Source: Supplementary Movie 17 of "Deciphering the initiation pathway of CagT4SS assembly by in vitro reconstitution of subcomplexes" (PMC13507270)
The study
The authors purify recombinant Helicobacter pylori proteins of the Cag type IV secretion system (CagX, CagY and CagM, made in E. coli) and study in vitro how they assemble, partly by high-speed atomic force microscopy (HS-AFM) in liquid. There are no cells in the movie.

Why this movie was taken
It is a substrate control. CagX is immobilized on bare mica, rather than the APTES-treated mica used in the main CagX experiments, and CagM is then added; the stated concentrations for this pair are 3.33 µM CagX and 142 nM CagM. A label reads "Addition of CagM to CagX rings on mica". It is a single panel with no fluorescence: colour shows height, dark low and bright high, on a bar of 0 to 19.0 nm in the first frame and 0 to 21.7 nm in the last. Printed clock 0 to 762 s; scale bar 100 nm in the first frame, none visible in the last. The image position differs between these frames, so view or scale may change. Scan mode and frame interval are not known to us.

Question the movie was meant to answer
What, if anything, happens to CagX on bare mica after CagM is added?

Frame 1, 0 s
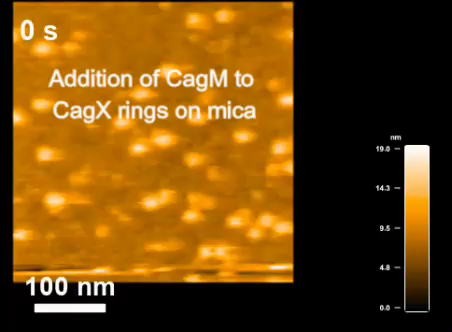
The proteins here come from the outer membrane core complex of *H. pylori*'s Cag type IV secretion system, the envelope-spanning machine that delivers CagA into gastric epithelial cells. In the complete machine, known from cryo-EM, CagX (VirB9-like) and CagY (VirB10-like) contribute to stacked rings in the outer membrane and periplasm, and CagM, which is specific to the Cag system, helps build the outer layer. Here only CagX and CagM are present, so any assembly must come from their own contacts and the support. Bare mica is negatively charged in water, whereas APTES makes it positive, so this control asks whether CagX's behaviour with CagM depends on how the surface holds or orients it.

At the start, CagX sits as scattered, mostly separate particles, roughly 20–35 nm across (broadened by the tip) and several nanometres above the mica, with a few touching neighbours. Lower, fainter particles lie among them, perhaps smaller oligomers, differently oriented or loosely held protein. The label calls them rings, but I cannot resolve a convincing central pore; one twin-peaked particle could be a ring or two neighbours, and lies near disturbed scan lines. Much mica remains free. Height alone cannot separate CagX from CagM, and whether CagM has arrived is unclear, so this is only a provisional baseline.

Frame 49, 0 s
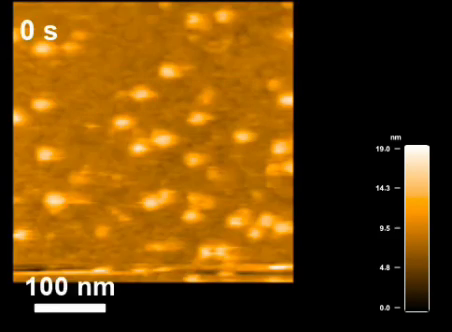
CagX has done nothing new here, because no experimental time has passed: the clock still reads 0 s and this is the same scan held on screen while the title is removed. The identical particle positions therefore say nothing about how firmly mica holds CagX, or whether it responds to CagM.

With the title gone, the baseline is more complete. The CagX particles it covered are mostly separate, like the rest, giving roughly 25–30 prominent particles across a field about 400 nm wide, with mica exposed between them. CagX is therefore sparse and irregularly placed, neither a packed layer nor an ordered array. None of the newly visible particles shows a clear pore; a tilted ring, a filled centre or simply tip broadening could explain that. Many have short tails along the scan lines, more likely from the tip tracking tall particles than from protein extensions.

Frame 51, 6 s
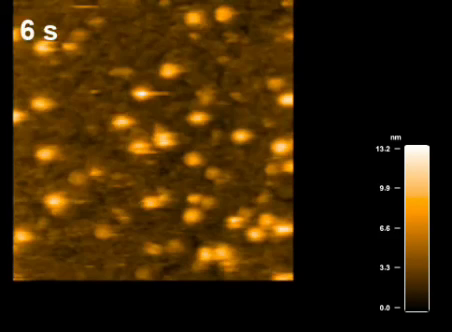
CagX is holding its place on bare mica: nearly every prominent particle from 0 s is still there at 6 s, within a few nanometres of its starting position. This is the first real evidence that mica retains CagX firmly enough to survive repeated scanning, probably through many weak contacts. I see no CagX array forming, no wave of detachment and no clear growth that would point to CagM binding. The darker background reflects the height bar's change from 19.0 to 13.2 nm; the tall particles still stand roughly 7–9 nm above their surroundings.

The lower particles are less consistent. A few appear, fade or change outline between the tall ones, which could mean loosely held CagX, arriving CagM or uneven tip tracking; one pair of scans cannot decide. The twin-peaked particle I thought might be a ring now looks more like two or three touching particles, and no convincing pore is visible elsewhere.

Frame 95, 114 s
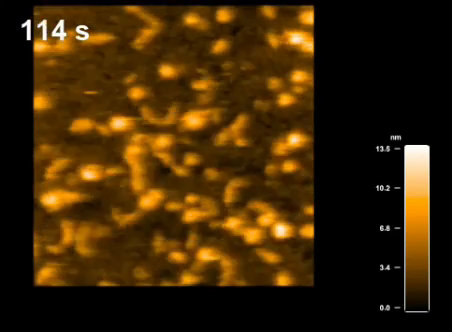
New material is settling among the CagX particles, and a few of those particles are being remodelled. Low, irregular bodies appear from 12–18 s and multiply through 42–60 s. By 78–114 s many are elongated, bent or branched strands with crests about 3–5 nm above the mica, against 7–9 nm for CagX. They change shape and place between scans, so most are held more loosely than CagX. The timing suggests CagM arriving. The same study labels filamentous and then ring oligomers in its CagM-only movie on APTES-mica, so strands need not contain CagX, though height cannot exclude it here.

Most CagX particles keep their positions, but the response is uneven. One near the centre broadens by 60 s, is crescent-shaped by 72–84 s, and an 80-nm strand runs from its site by 108–114 s. Another, nearer the right, grows by 42 s, then gives way to a lower, branched form. In a touching pair at the lower edge, one member drops to strand height by about 108 s. CagM may be opening or extending CagX assemblies, but detachment followed by strand adsorption could look the same. No ordered array or clear ring forms.

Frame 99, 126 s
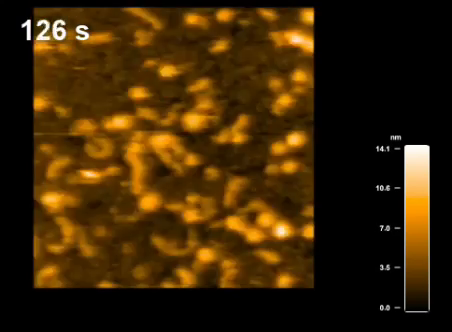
Curved strands are settling on mica, and one has become the first ring-like body. It lies just below a CagX particle on the left and the strand beside it, on mica that was bare at 114 s: an open curve touching that strand at 120 s, then a nearly closed, notched loop about 40 nm across and 3–4 nm high at 126 s. It is much lower than the tall CagX particles and has no CagX particle at its site. It probably grew from CagM, newly landed or passed on from the touching strand, perhaps carrying CagX. Its width resembles the roughly 40-nm native core complex (PMC7511236), but tip broadening and the notch make that weak evidence for a native-like ring.

Closure is not the general direction. Right of the 80-nm strand, a loop visible at 120 s has become two roughly parallel arms. The hook beside a round CagX particle fades, while a U-shaped arc appears near the lower edge. These strands seem flexible and weakly held, although tip drag could also bend them. The 80-nm strand itself stays put, so not every strand is loose. Most tall CagX particles remain anchored.

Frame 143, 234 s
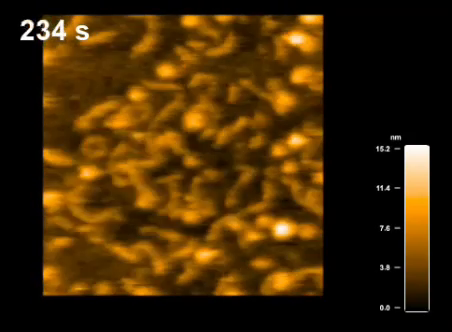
Strands keep accumulating, and by 234 s they form a crowded, irregular mesh between the CagX particles. Supply from solution, probably of CagM alone or with CagX, outpaces loss. About three quarters of the prominent CagX particles still stand at their original places, so the mesh grows mainly around them. The upper-left mica, where CagX is sparse, stays barest. CagX might seed or trap strands, but uneven adsorption could do the same.

One CagX particle is itself gaining material. The tallest, at lower right, rises from about 9 nm at the start and 11 nm near 110 s to about 13 nm by 216 s, while most other CagX particles do not grow. Protein is probably binding on top of it, since its position is fixed.

The left-hand ring loses its notch by 138 s and is still present at 234 s, about 40 nm across, so it was not a passing fold. Closure may stabilize it by satisfying contacts left open at strand ends, though firm pinning is also possible. Other loops are transient: the lower arc curls into an oval by 198 s, then gives way to a wavy strand. The 80-nm strand tilts and is remodelled at its upper end. Streaking limits the scans near 216 s.

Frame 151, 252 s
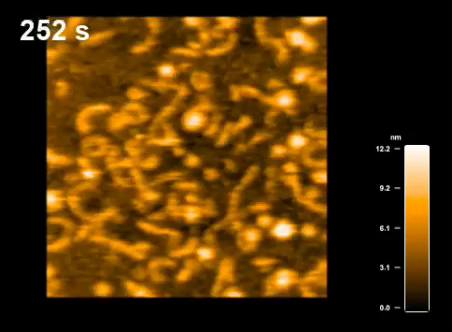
Strands are swapping contacts at short range on the mica. Right of centre, a low oblique piece is continuous at 240 s with a curved strand on its right. By 246 s the two have separated at a shared junction, where the foot of an upright segment also arrives. By 252 s the oblique piece meets that upright segment instead, as one bent strand about 110 nm long, and only a short fragment of the right-hand strand remains nearby. Weak contacts that can re-form between strand ends would suit this, probably in CagM alone or with CagX, though sliding until ends touch would look the same. At upper left, an oblique rod curls through a hook into a C-shape, suggesting strands with some built-in curvature.

The left-hand ring persists with a central depression. A second ring beside a neighbouring body is clearest at 246 s and partly obscured by 252 s, while an arch above the central CagX particle now looks like a small loop. A low loop also shows against a CagX particle next to the tallest one, perhaps strand wrapping it or the particle itself opening. Most tall CagX particles stay anchored.

The whole field sharpens at 246 s, probably from better tip tracking, so part of the earlier "mesh" was separate strands blurred together.

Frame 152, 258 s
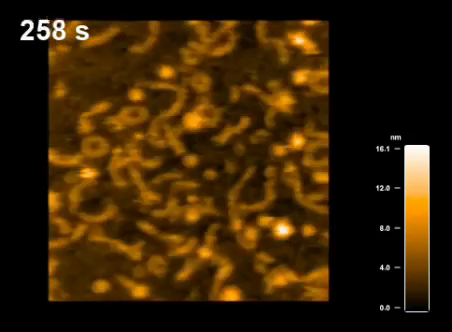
The strands are trading partners and changing curvature within a single 6-s step, so their contacts look weak and reversible. The roughly 110-nm strand right of centre has not lasted. Its upper segment now curves at its base into the neighbouring right-hand strand, making a deep U, while the lower oblique piece appears separate and lies near a CagX particle. This is a second exchange at the same junction within two scans, although end-to-end touching without bonding could explain both. The upper-left C-shape has also opened into a bent, two-part strand.

Closed forms persist better over this step. The left-hand ring, still about 40 nm across, shows a clear central depression, as does the second ring, and a loop sits against the central CagX particle. Below the left-hand ring, a wider arc, roughly 65 nm across, stays open, so curvature is not fixed. Closure may leave no free ends to exchange, although sharper tracking also makes the holes easier to see. Most tall CagX particles remain anchored.

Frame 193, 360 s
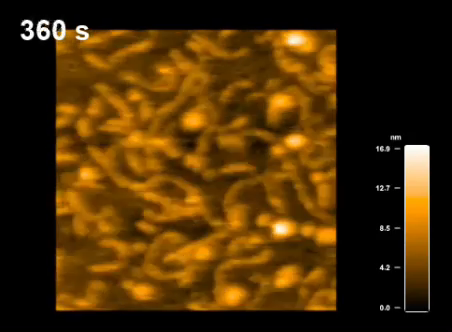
The strands are closing and reopening on the mica, so ring formation here looks reversible. The wide arc below the left-hand ring curls shut by 264–270 s into a ring about 60 nm across, stays recognizable, though distorted, to about 324 s, then breaks into short pieces by 336–342 s. The deep U right of centre also closes by 300 s, at about 55 nm, and has reopened into an arch by 330 s. Even the left-hand ring is last clear at 300 s, and a longer strand crosses its site at 360 s, so closed forms are not as stable as they first seemed.

The varied diameters suggest flexible strands, probably of CagM alone or with CagX, closing wherever their ends meet rather than a ring with a fixed subunit number. Continued crowding may displace or break them; tip force could contribute.

CagX responds unevenly. Several tall particles remain anchored, but by 342 s only about half of those prominent at 6 s still rise above strand height; the one next to the tallest, looped earlier, has sunk from about 7 to 4 nm. They could be buried, dismantled or displaced. One at right has become broader and rounder, possibly by binding arriving protein.

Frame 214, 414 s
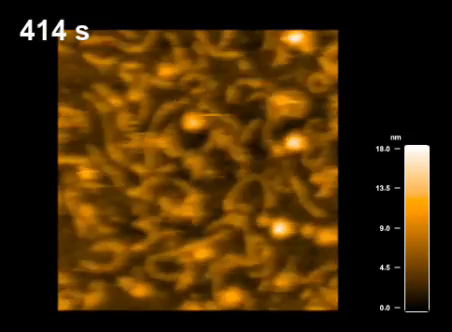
The mesh is now rearranging more than it is visibly filling in: strands keep curling and closing within a field that already looks crowded at 360 s, and visible strand length rises only slightly. Free mica may be running short, though strands stacking on strands would be hard to see here.

Right of centre, the arch narrows at its base by 402 s and is a closed oval again at 414 s, so the same strand region can re-close after opening. At lower left, two short rods give way to a C-shape by 372–378 s, which lasts to 414 s without a lasting seal. A left-of-centre oval stays recognizable throughout. Its raised, lumpy side sits within about 10 nm of a CagX particle standing there since the start, at 7–8 nm, so this loop is probably a strand docked on CagX. That is the clearest sign here of contact between the two, although chance meeting remains possible.

A small ring, about 30 nm across, appears at upper right, widening the range of loop sizes. The rounder CagX particle at right now looks broad after a strand curled around it, but its height holds at about 9 nm, so it is probably wrapped rather than collapsed. The tallest particles remain anchored.

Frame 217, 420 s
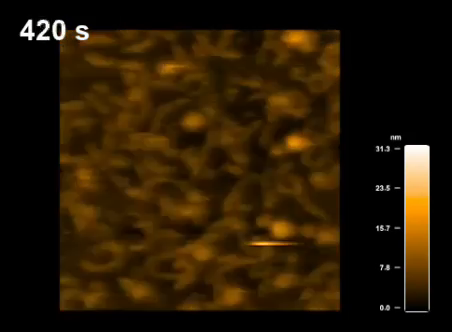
The CagX–strand layer stays largely intact over this step, and its apparent fading is not protein loss: the height bar has jumped from 18.0 to 31.3 nm, probably because of one very tall scan line just below the lower-right CagX particle. That line is most likely the tip losing tracking or briefly catching loose protein. The CagX particle beside it remains in place, as do the other tallest ones, which still stand well above the strands, so mica's hold on them survives the disturbance.

Several loops also persist, including the closed oval right of centre and the left-of-centre oval with its lumpy side. The lower-left C-shape now looks closer to a ring, but its closure is uncertain at this reduced contrast. At far left, the paired oblique strands of 414 s are no longer clear, and shorter curved pieces lie near their site. Local bending or breakage would fit the earlier exchange, though poorer tracking could also hide them. No new growth or ordered array is evident.

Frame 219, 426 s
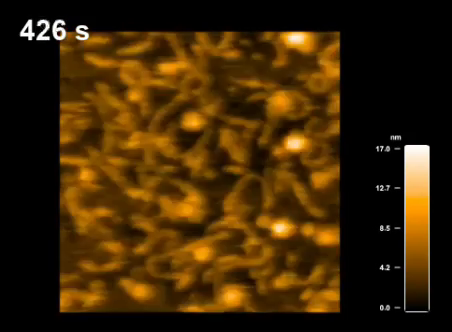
The CagX–strand layer has come through the tracking disturbance without visible damage. The tall scan line is gone, and the area it crossed shows curved strands rather than a gap or large aggregate, so it was probably a tip event or briefly caught protein. With the height bar back to 17.0 nm, the layer's apparent gain in height is not new growth.

The tallest CagX particles remain anchored. The broad one at right now resolves into a rounded core with a curved strand beside it, supporting association around CagX rather than its conversion into strand.

Little has rearranged overall. The closed oval right of centre and the loop on the CagX particle left of centre both persist, as does a narrow hairpin, up to about 100 nm long, beside the lower-centre CagX particle, which already lay there before the disturbance. The lower-left near-ring now appears as a lower arc beside a separate piece, so closure there was not secure. A long oblique strand at far left weakens the suggestion of breakage there.

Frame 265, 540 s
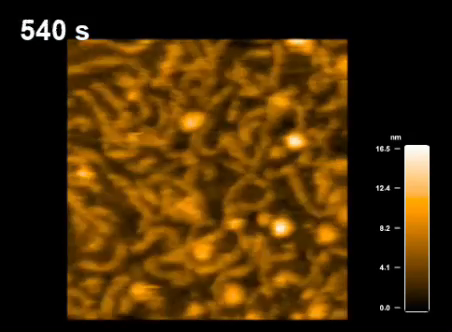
The layer around the anchored CagX is mostly rearranging, with new strand filling only local gaps. A sharper scan at 462 s resolves the crowded field into separate curved strands with open mica between them; after that, visible strand length per area barely changes to 540 s. The clearest filling is the bare pocket left of the broad CagX particle, largely open to 504 s and crossed by curved strands by 516–540 s. New adsorption, probably of CagM alone or with CagX, would explain this, although neighbouring strands could also have slid in.

Short runs of strands now lie side by side at upper left, as crowding alone could produce, without a lattice. The arch right of centre re-closes by 444 s and stays mostly an oval to 540 s, with a brief opening near 534 s. A lower-left loop about 50 nm across, nearly closed at 456–504 s, has become open arcs by 516–540 s, and a loop below the central CagX particle also disappears, so loop persistence varies.

The tallest CagX particles hold their places and do not visibly convert into strand. The central one gains height instead, from about 10 to 11 nm, after starting near 7.5 nm, so protein is probably still binding on it.

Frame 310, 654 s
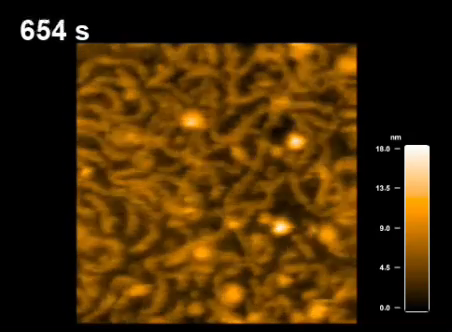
The added protein keeps joining the layer, and crowding is now forcing neighbouring strands into local alignment. On the left, short side-by-side runs extend into nested arcs, clear by 594 s and denser by 654 s, while visible strand length per area rises by roughly a tenth. They follow one another's curves with no constant direction, which suits flexible strands filling the remaining mica better than lattice assembly. Bare gaps left of centre narrow mainly after 612 s, although the pocket between two upper-right CagX particles stays open.

Ring closure remains reversible. The lower-left arcs re-close by 576 s and form a clear ring to 630 s, then open on one side by 642–654 s. The oval right of centre becomes triangular by 576 s and is squeezed to a narrow loop by 654 s, probably by neighbours pressing in, though a slow tip push is possible. The left-of-centre raised body gathers extra strands by 576–594 s and sheds them by 630–654 s, but its tall core stays on the original CagX site, so strands come and go around a fixed particle.

The tallest CagX particles stay anchored. One beside the open pocket sinks gradually, from about 8.5 to 7 nm over many scans, so material may be leaving it.

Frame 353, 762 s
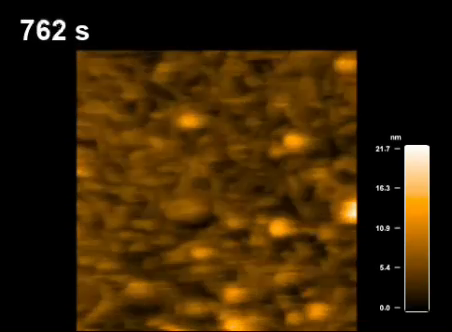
A few of the last clear gaps fill, but the strand layer stops short of a demonstrable complete coat around CagX. The pocket between the two upper-right CagX particles, open at 666 s, is crossed by strands by 684 s and largely filled by 702 s. Overall coverage levels off, however, at roughly 70% even with tip broadening. The left-hand nested arcs survive to 702 s, then lose definition by 726 s. Further adsorption or stacking could cause that, but worsening tip tracking means the blur cannot be read as fusion or breakdown.

Left of centre, a raised oval body about 65 nm wide stands out by 762 s. It lies on the CagX site that has carried a tall core and docked strands since much earlier, so it is probably CagX with bound protein, smeared by the tip. A body 17–18 nm tall at the right edge, rising from 732–744 s, may be an arriving aggregate or loose protein; it also rescales the heights, so the layer's dimming is not loss.

The tallest CagX particles remain anchored to the end, but the one beside the filled pocket has sunk to about 5–6 nm. CagM addition is thus followed by a disordered layer of flexible strands and transient loops, without an ordered array; whether those strands contain CagX remains unresolved.

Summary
CagX and CagM belong to the outer membrane core complex of *H. pylori*'s Cag secretion system; here only their own contacts and the mica can drive assembly. At the start, CagX sits as scattered particles, 20–35 nm across and 7–9 nm high, without convincing pores. Low bodies appear from 12–18 s and become bent strands, roughly 3–5 nm high, by 78–114 s. These are probably CagM, alone or with CagX. A loop closes by 126 s on mica that was bare at 114 s. Through 240–426 s, strands bend, touch, part, close and reopen within one or a few 6-s steps, so their contacts look weak and reversible. Strands crowd the field by 234 s, accumulate more slowly after about 300 s, and run in nested arcs by 594–654 s. Coverage levels off at roughly 70%, and poorer tracking blurs the last scans. About half of the prominent CagX particles still stand above the strands from 342 s to the end. The lower-right one grows from about 9 to 13 nm by 216 s and the central one from 7.5 to 11 nm by 540 s, probably by binding protein.

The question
The movie answers this partly. After CagM addition, flexible strands and transient loops cover much of the mica, and CagX responds unevenly: some particles stay, at least two gain height, and about half fall to strand height or below by 342 s. I see no ordered array and no general conversion of CagX into strands, although a few sites were taken over by strands. Frames at 0, 126, 258 and 426 s show the sequence best. The movie cannot show what the strands contain, whether they need CagX, or exactly when CagM arrived. Unbound CagX, if not washed away, could contribute. It contains no APTES comparison, but the same study's APTES movie starts with packed CagX rings that have visible pores, unlike the sparse, poreless particles here. That fits a substrate effect on CagX, though scan size and preparation may differ.

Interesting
1. Loops range from about 30 to 60 nm across, and the arch right of centre closes and reopens repeatedly. This could mean flexible polymers without a fixed subunit number, rather than core-complex rings. I am fairly confident of the variable size, less so of the cause, since the tip may bend strands. Vary scan force and rate, and image rings by negative-stain EM.

2. The first clear loop forms on bare mica, with no CagX particle at its site. CagM might therefore form strands without immobilized CagX; the same study labels filaments and rings of CagM alone on APTES-mica, which supports this. Soluble CagX could still have joined. Confidence is moderate to good. Add CagM to bare mica without CagX, and label each protein with a distinct tag.

3. CagX particles part ways: two grow by 3–4 nm while about half drop to strand height by 342 s, and few are lost afterwards. Growth suggests CagM stacking on CagX; the drop could be burial, dismantling or displacement. I am confident of the height changes, not of their cause. Scan CagX for 762 s with buffer alone, and follow labelled CagX.

